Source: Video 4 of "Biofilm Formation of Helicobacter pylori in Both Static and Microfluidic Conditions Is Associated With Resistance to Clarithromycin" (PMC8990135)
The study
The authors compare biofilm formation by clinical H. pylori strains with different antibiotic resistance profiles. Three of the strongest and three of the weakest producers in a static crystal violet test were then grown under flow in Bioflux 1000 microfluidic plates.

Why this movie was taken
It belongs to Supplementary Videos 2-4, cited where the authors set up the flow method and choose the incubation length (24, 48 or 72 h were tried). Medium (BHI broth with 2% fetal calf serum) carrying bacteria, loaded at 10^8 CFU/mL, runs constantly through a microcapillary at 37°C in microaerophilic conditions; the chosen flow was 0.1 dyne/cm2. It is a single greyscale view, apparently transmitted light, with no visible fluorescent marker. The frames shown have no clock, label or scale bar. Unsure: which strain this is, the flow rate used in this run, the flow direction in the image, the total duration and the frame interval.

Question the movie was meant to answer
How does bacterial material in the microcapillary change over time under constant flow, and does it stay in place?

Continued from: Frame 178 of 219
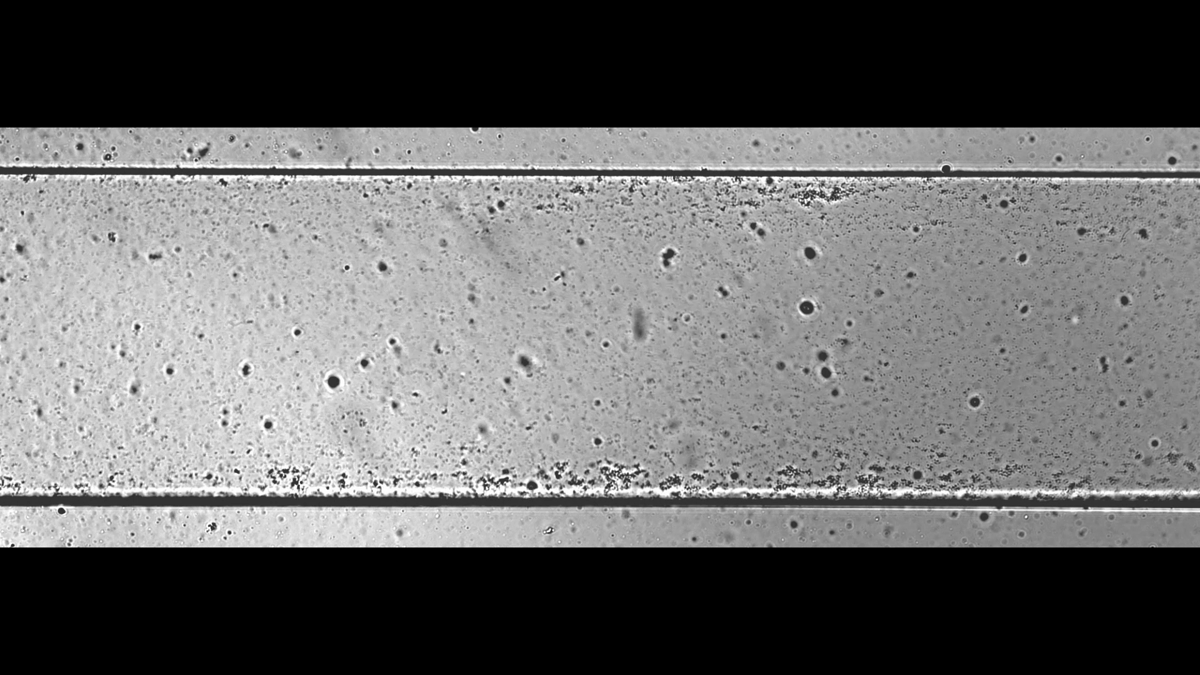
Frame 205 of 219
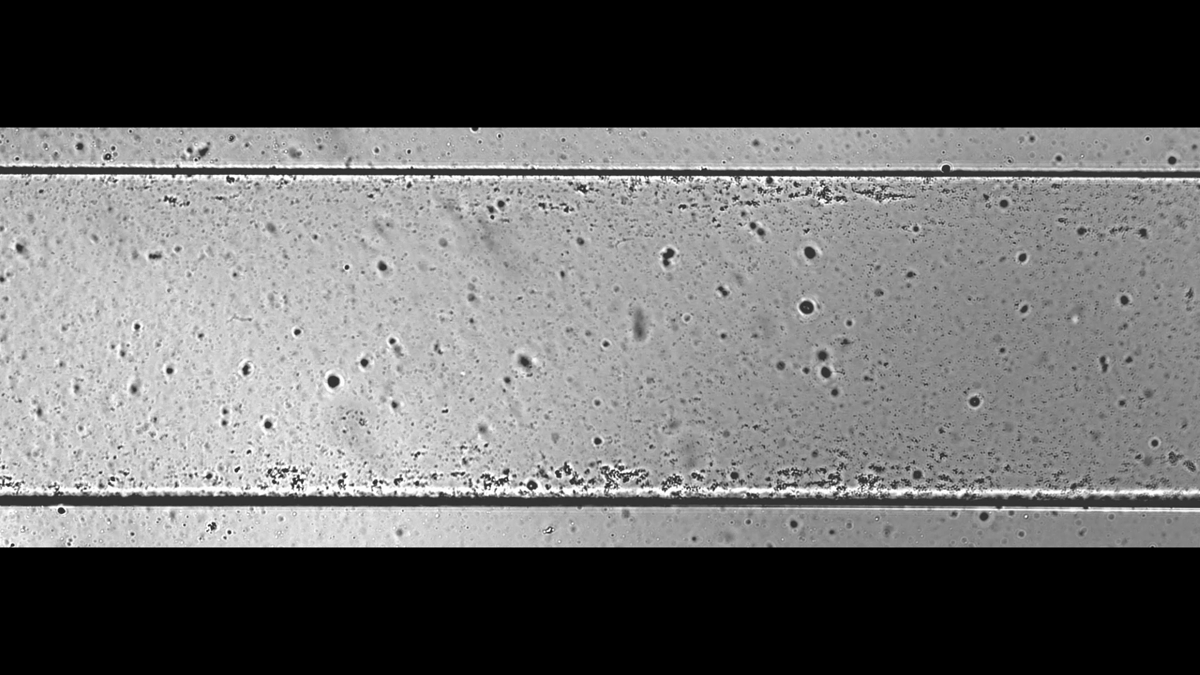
The stripped floor does not recover: *H. pylori* persists mainly in the sheltered bands along both walls, while clumps that reach the open channel fail to stay. By frame 183 a dense clump and several smaller ones sit on the floor toward one end of the view, but they are gone in the next image, at frame 184. Two small clusters that outlasted the stripping at frame 178 disappear as well. Bacterial material therefore still arrives, or breaks loose nearby, without gaining a lasting grip.

The wall clusters are held but not fixed. The densest one stretches along the channel axis, splits in two, and its parts creep downstream by frame 205, so even in the slower flow cell-to-cell bonds and floor contacts yield gradually. A small new cluster beside the same wall persists from frame 187, consistent with capture or local sliding.

Most of the fine specks hold their places from frame 178 onward, far more than at the start of the movie, so they are probably attached cells or residue rather than drifting arrivals, yet they found no new rows. In a similar number of early frames the dark cover more than tripled; now it does not rise at all. Drag may be stronger, or fewer adhesive cells may be arriving.

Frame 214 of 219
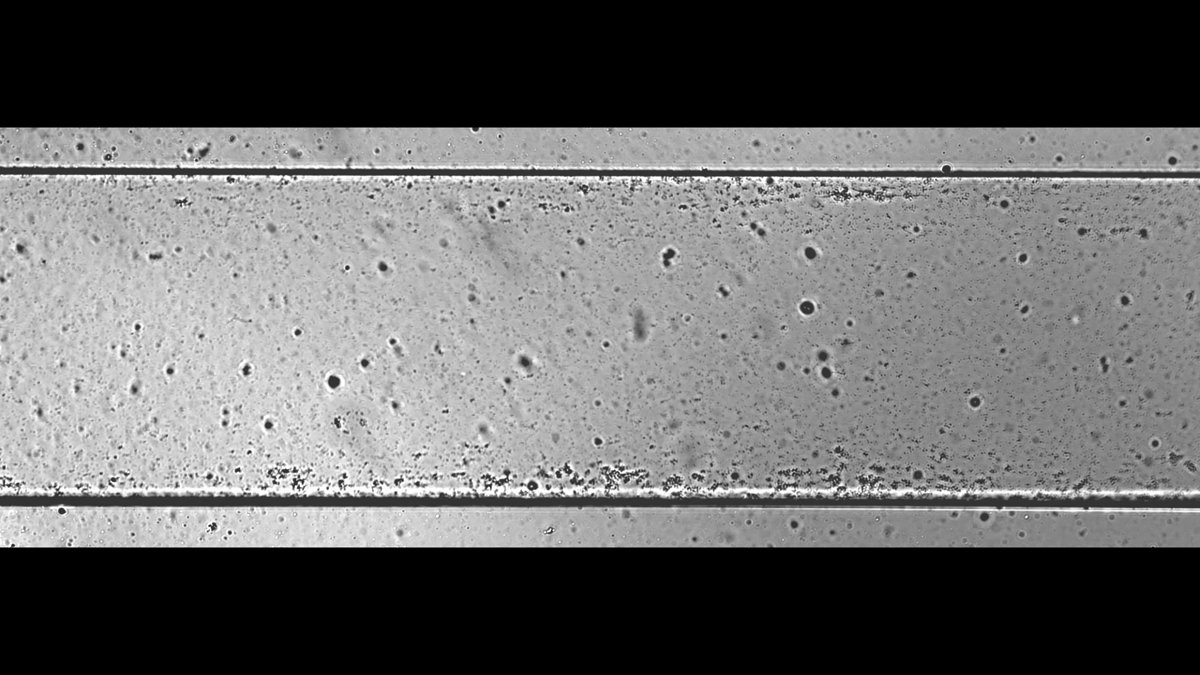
The open floor can still catch *H. pylori*, but only barely. By frame 211 a small, compact clump of cells sits below the large stationary body that gathered an attached row early in the movie, and it is still there at frame 214. This slightly qualifies the last note's view that clumps reaching the open channel fail to stay, though the hold is brief so far. The clump appeared abruptly, favouring capture over local division. It lies at the edge of a small group of fixed specks, which may have offered extra grip; the faint smudge around them has been there since the start and is probably a deposit, not new growth. A short chain of about four cells beside the same large body at frame 211 is gone by frame 214, so most contacts there are probably still transient.

Along the walls, the sheltered clusters mostly hold. One small cluster draws into a tighter clump, and part of a longer band beside the same wall looks more compact, consistent with local sliding and cohesion. Most specks and dark bodies keep their places, so there is no channel-wide regrowth.

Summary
*H. pylori* builds patchy biofilm here through adhesion, cohesion and recapture, working against drag. The file holds 73 images, each shown for three frames, so changes called abrupt happen within one sampling step. If the run lasted 24, 48 or 72 h with even spacing, one step would be about 20, 40 or 60 minutes, but this is a guess. Dispersed cells (frame 1) exchange with the flow, then form clumps from about frame 7 and anchored rows along the channel axis by frames 10-31. Dark cover rises from about 5% to 21% by frame 52 and levels off near 25%. Broad aggregates appear by frame 58 and dense masses by frames 79-115, each in a single step, so capture of clumps shed upstream is more likely than local division alone. The largest slab then creeps, pivots and bends from frames 115 to 175 without breaking apart, overrunning anchored bodies. Cell-to-cell bonds, probably reinforced by matrix, therefore outlast floor contacts. Meanwhile a little over half of the small clumps stay put.

Between frames 175 and 178, in one step, nearly everything on the open floor disappears and cover falls to 6-7%. A flow surge, a bubble or a sweeping raft of biofilm could do this, but none is seen. Clusters along the side walls survive, and some of them creep. Through frame 214 the floor catches only occasional small clumps and does not rebuild its rows.

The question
The movie answers partly. Bacterial material accumulates from dispersed cells to rows, aggregates and large masses (frames 1, 31, 58, 115), but never forms a continuous mat. Retention is conditional: many small rows persist while bulky masses slide or leave (frames 109-175), and almost all open-floor material is lost between frames 175 and 178, leaving wall clusters (frames 178-214). Material therefore stays for a time, but most does not remain to the end. The companion runs in Videos 2 and 3 also lose open-floor material within single steps, at different points in their recordings, so abrupt loss is not peculiar to this capillary. The movie cannot give rates, separate growth from capture, or show why the loss occurred, since the interval, strain, flow rate and actual flow direction are unknown. "Downstream" is inferred from the shared movement of large masses; early rows lie on either side of obstacles.

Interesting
First, the slab deforms and travels as one body. This could mean that biofilm spreads by moving cohesive pieces as well as single cells. I am confident of the movement, less so of matrix as its cause. Protease treatment with matrix staining under stepped shear would test it; DNase alone may mislead, because *H. pylori* biofilm DNA appears shielded by membrane vesicles and DNase did not reduce biofilm biomass in earlier work (PMC4679919).

Second, survivors lie along both walls after frame 178, suggesting low-shear refuges. Wall clusters also outlast the loss in Video 2, and an earlier, partial loss in Video 3 clears mid-channel more than the sides. The pattern is clear, its cause only probable. Flow modelling with tracer beads, and channels of different cross-section, could separate shear from wall adhesion.

Third, the stripped floor recovers poorly, although early cover more than tripled within a similar number of frames. The specks left behind also stay fixed, whereas early specks were mostly exchanged. Fewer or less adhesive arriving cells, stronger drag or an altered surface could explain this. My confidence is low, because the recording interval may vary. Reloading fresh, labelled bacteria at a measured flow, with viability staining and timed imaging, would distinguish these. Local division could be tracked in the same run by stopping the bacterial supply.

